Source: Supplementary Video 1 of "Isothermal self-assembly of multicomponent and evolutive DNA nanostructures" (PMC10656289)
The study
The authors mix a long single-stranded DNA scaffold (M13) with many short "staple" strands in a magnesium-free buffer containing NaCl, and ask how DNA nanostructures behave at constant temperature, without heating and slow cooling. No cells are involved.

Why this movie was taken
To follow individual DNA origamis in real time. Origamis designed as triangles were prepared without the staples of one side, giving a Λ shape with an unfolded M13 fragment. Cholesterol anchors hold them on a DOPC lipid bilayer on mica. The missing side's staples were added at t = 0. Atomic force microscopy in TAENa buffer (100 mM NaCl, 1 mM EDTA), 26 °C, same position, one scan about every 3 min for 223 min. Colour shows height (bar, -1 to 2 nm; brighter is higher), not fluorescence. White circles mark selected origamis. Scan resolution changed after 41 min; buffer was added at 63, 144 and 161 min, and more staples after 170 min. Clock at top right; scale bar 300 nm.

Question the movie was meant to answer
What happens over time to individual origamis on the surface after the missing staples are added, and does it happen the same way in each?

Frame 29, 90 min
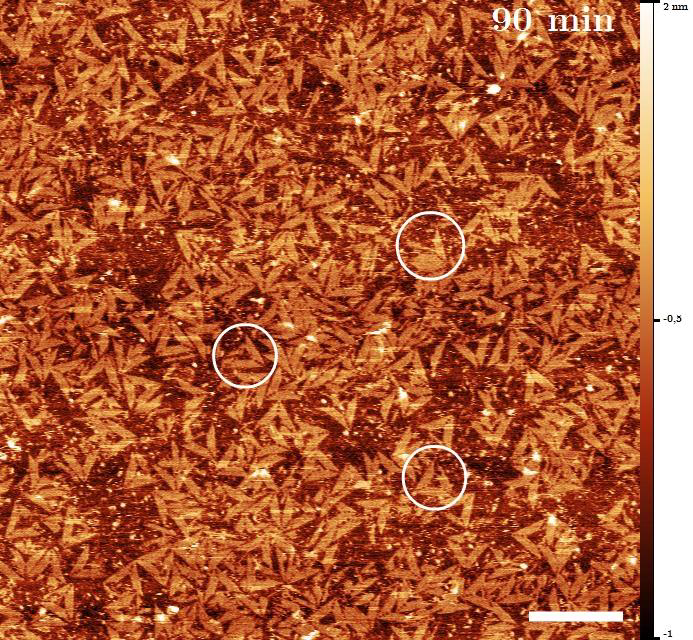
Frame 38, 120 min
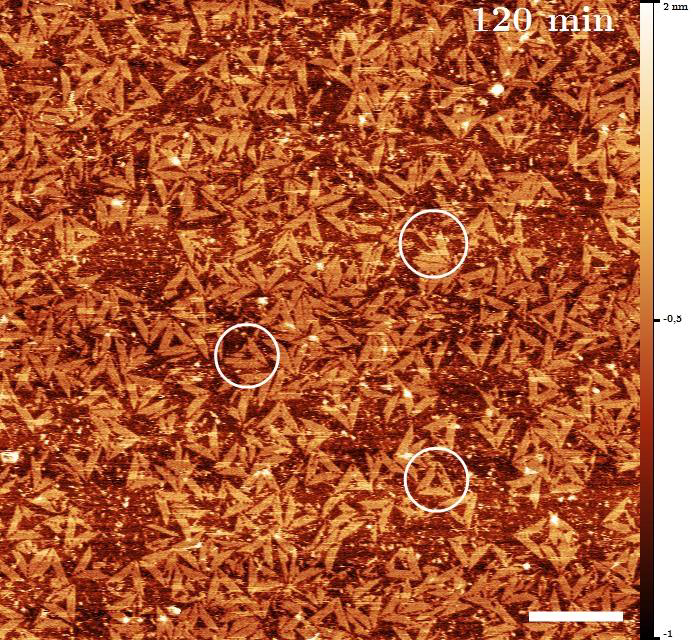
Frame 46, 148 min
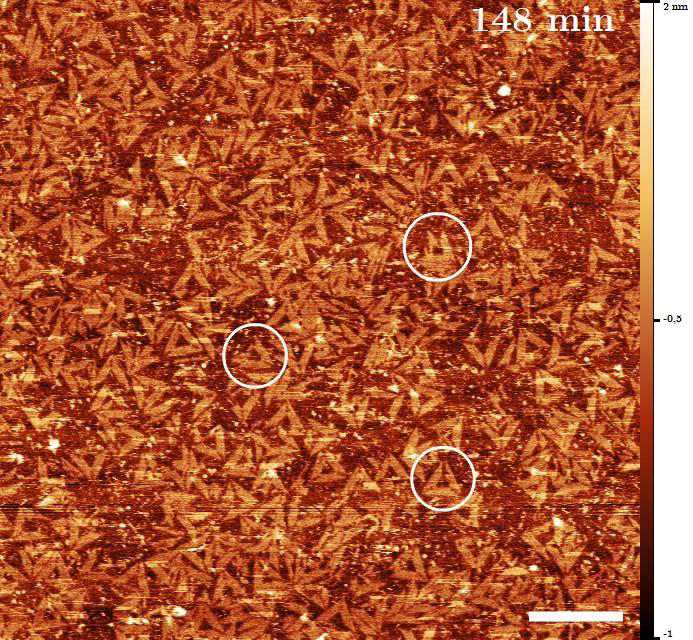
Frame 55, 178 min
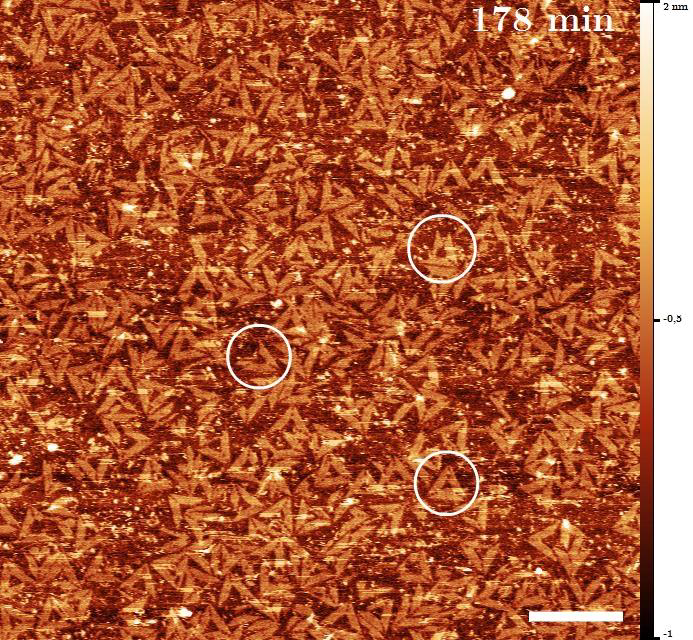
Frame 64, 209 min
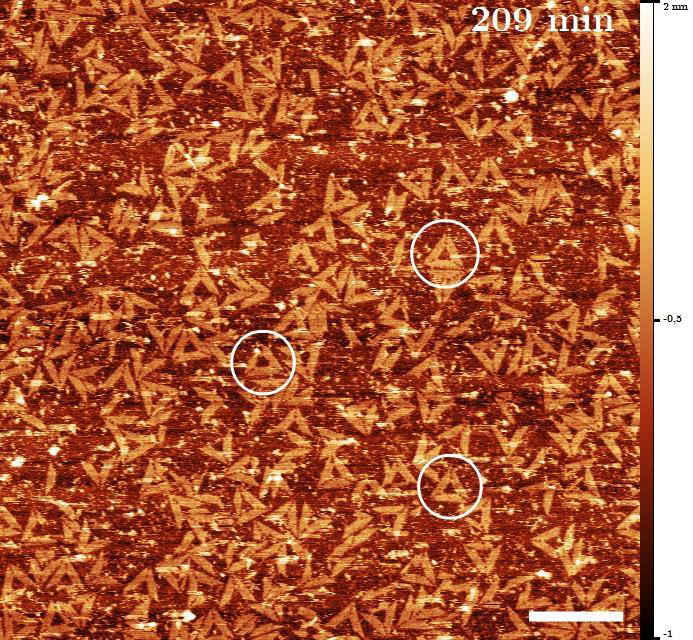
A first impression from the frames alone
A third side forms as a free arm, swings upright, then waits about 40 min before its last corner joins. Frames: an oblique strip grows inside the opening from about 114-120 min, stands upright between 137 and 141 min, keeps its tip some 30-45 nm from the other arm through 181 min, and meets it by 185 min. Inference: packing the helices, setting the hinge angle and joining the corner are separable steps, and the long-lived intermediate is a three-armed open chain rather than a thin bridge that later widens. The wait could reflect missing or mispaired corner staples, repulsion between arm ends in sodium, or strain from the docked neighbour.

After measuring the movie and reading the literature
A splayed side closes as it fills in
In one DNA triangle watched during self-assembly, an incomplete third side stood upright with its tip apart from the neighbouring arm for about 35 minutes, and its outer edge filled in one scan before the tips met, so it was not a finished side waiting only for a last corner.

Two things cannot be settled from this movie: what ended the wait, and whether the strip before the corrupted scan at about 141 min is the same object as the upright arm after it. Everything below concerns one origami, D of Fig. 4d.

The event is real. An oblique strip is clear from 120 min, and faint in averaged scans from about frame 26. It steepens from 0-30 degrees to 35-45, then 55-65, then about upright by 151 min. The tips then stay 34-40 nm apart in 8 of 8 scans from 154 to 178 min. They are 30 nm apart at 181 min and 17 nm at about 185 min, and remain closed. A finished corner itself reads 17 nm, so the excess gap is about 20 nm.

The reading that a finished side waited only for its corner does not hold. After each scan was re-registered on the base, the outer lower edge of the side was low in 11 of 11 scans from 144 to 178 min, 0.06-0.43 of origami height. It was full in the next 10 of 10, 0.93-1.08. It filled one scan before the tips met. Because a turning arm could mimic this, I tested the best rigid turn and shift of the waiting arm. It left 307 and 254 nm2 of the final side unexplained in the lower and upper parts, against 0-4 nm2 in two control comparisons. Signal rose 28%.

Some measurements weaken the account. About 78% of the final signal was already present during the wait, so this was most of a side and not a half-side. Growth was not confined to the lower part. A more central region already looked nearly full at frames 48-49, and frame 56 re-registered poorly.

The cause is untested. More of the missing side's staples were added after 170 min and closure followed at 181-185 min. Strain from the docked neighbour, repulsion and mispairing are equally open, and a sliding neighbour is not fully excluded.

Neither of the two other tracked origamis repeats it, a biased template search found no convincing second case, and the experiment was done once.

The paper shows these scans in Fig. 4d but labels them folding from outside to inside, which fits poorly with an outer edge that fills last. Simulations already describe partly folded precursors and late steps. This is a single new example of stepwise folding, useful mainly as a caution about one pathway label.

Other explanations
1. The paper's reading, folding parallel to the edge from outside to inside (about 15%). For: the first clear strip lies on the outer side of the opening. Against: during the wait the outer lower edge is the part that is missing in 11 of 11 scans.
2. Complete side waiting only for its corner staples (about 10%). For: about 78% of final signal already present; long stable gap; rotation contributes (best fit 8 deg). Against: residual area after the best rotation, and the outer edge filling before the tips meet.
3. Another origami or fragment sliding in (about 10%). For: a bar touches the strip at upper left in frames 31-40, the field is crowded, frame 44 is lost. Against: the piece becomes a permanent third side and none is seen to leave. Not excluded.
Cause of the wait and its end: untested. More A-side staples were added after 170 min and closure followed at 181-185 min; buffer was added at 144 and 161 min. Mispaired staples, charge repulsion, strain from the docked neighbour and tip forces are equally open.
Scan artefact: explains frame 44 and many bright crossbars, not a gap steady over eight scans that then stays closed.

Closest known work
Nearest: PMC10656289 (source, opened): same molecule and scans in Fig. 4d. Left as new: measured tip gap and wait, and the order of outer-edge fill then closure, which disagrees with its outside-to-inside label.
PMC11001925 (opened passages): simulations with partly folded precursors, late seams and metastable traps. Same kind of stepwise folding; no triangle side, no experiment on single molecules.
PMC7229852 (opened passages): simulated finished triangle of three trapezoids with two metastable shapes; not folding.
PMC6400978 (opened passages): strain at origami domain edges steers folding; end products only.
PMC12696799 (opened passages): cooperativity and partly folded intermediates; bulk data.
PMC9479157, PMC4560778, PMC9268156 (abstracts only): simulated nucleation barriers; real-time AFM of already folded origamis on bilayers.
Lee Tin Wah et al. 2016, ACS Nano (cited in the supplement) was not found in open form and not read; the supplement describes such earlier work as snapshots of populations.

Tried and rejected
Half-side intermediate during the wait: dropped, because about 78% of final signal is already present. Rank test on the first ROI (p=0.0005): not relied on, because successive frames are not independent and that ROI overlapped at frames 48-49. Automatic circle finding failed. First registration call errored and was replaced. Single-scan bar angles were too noisy. Thresholded arm area was too streaky. Template counts did not isolate real half-side triangles. Frame 44 is unusable.

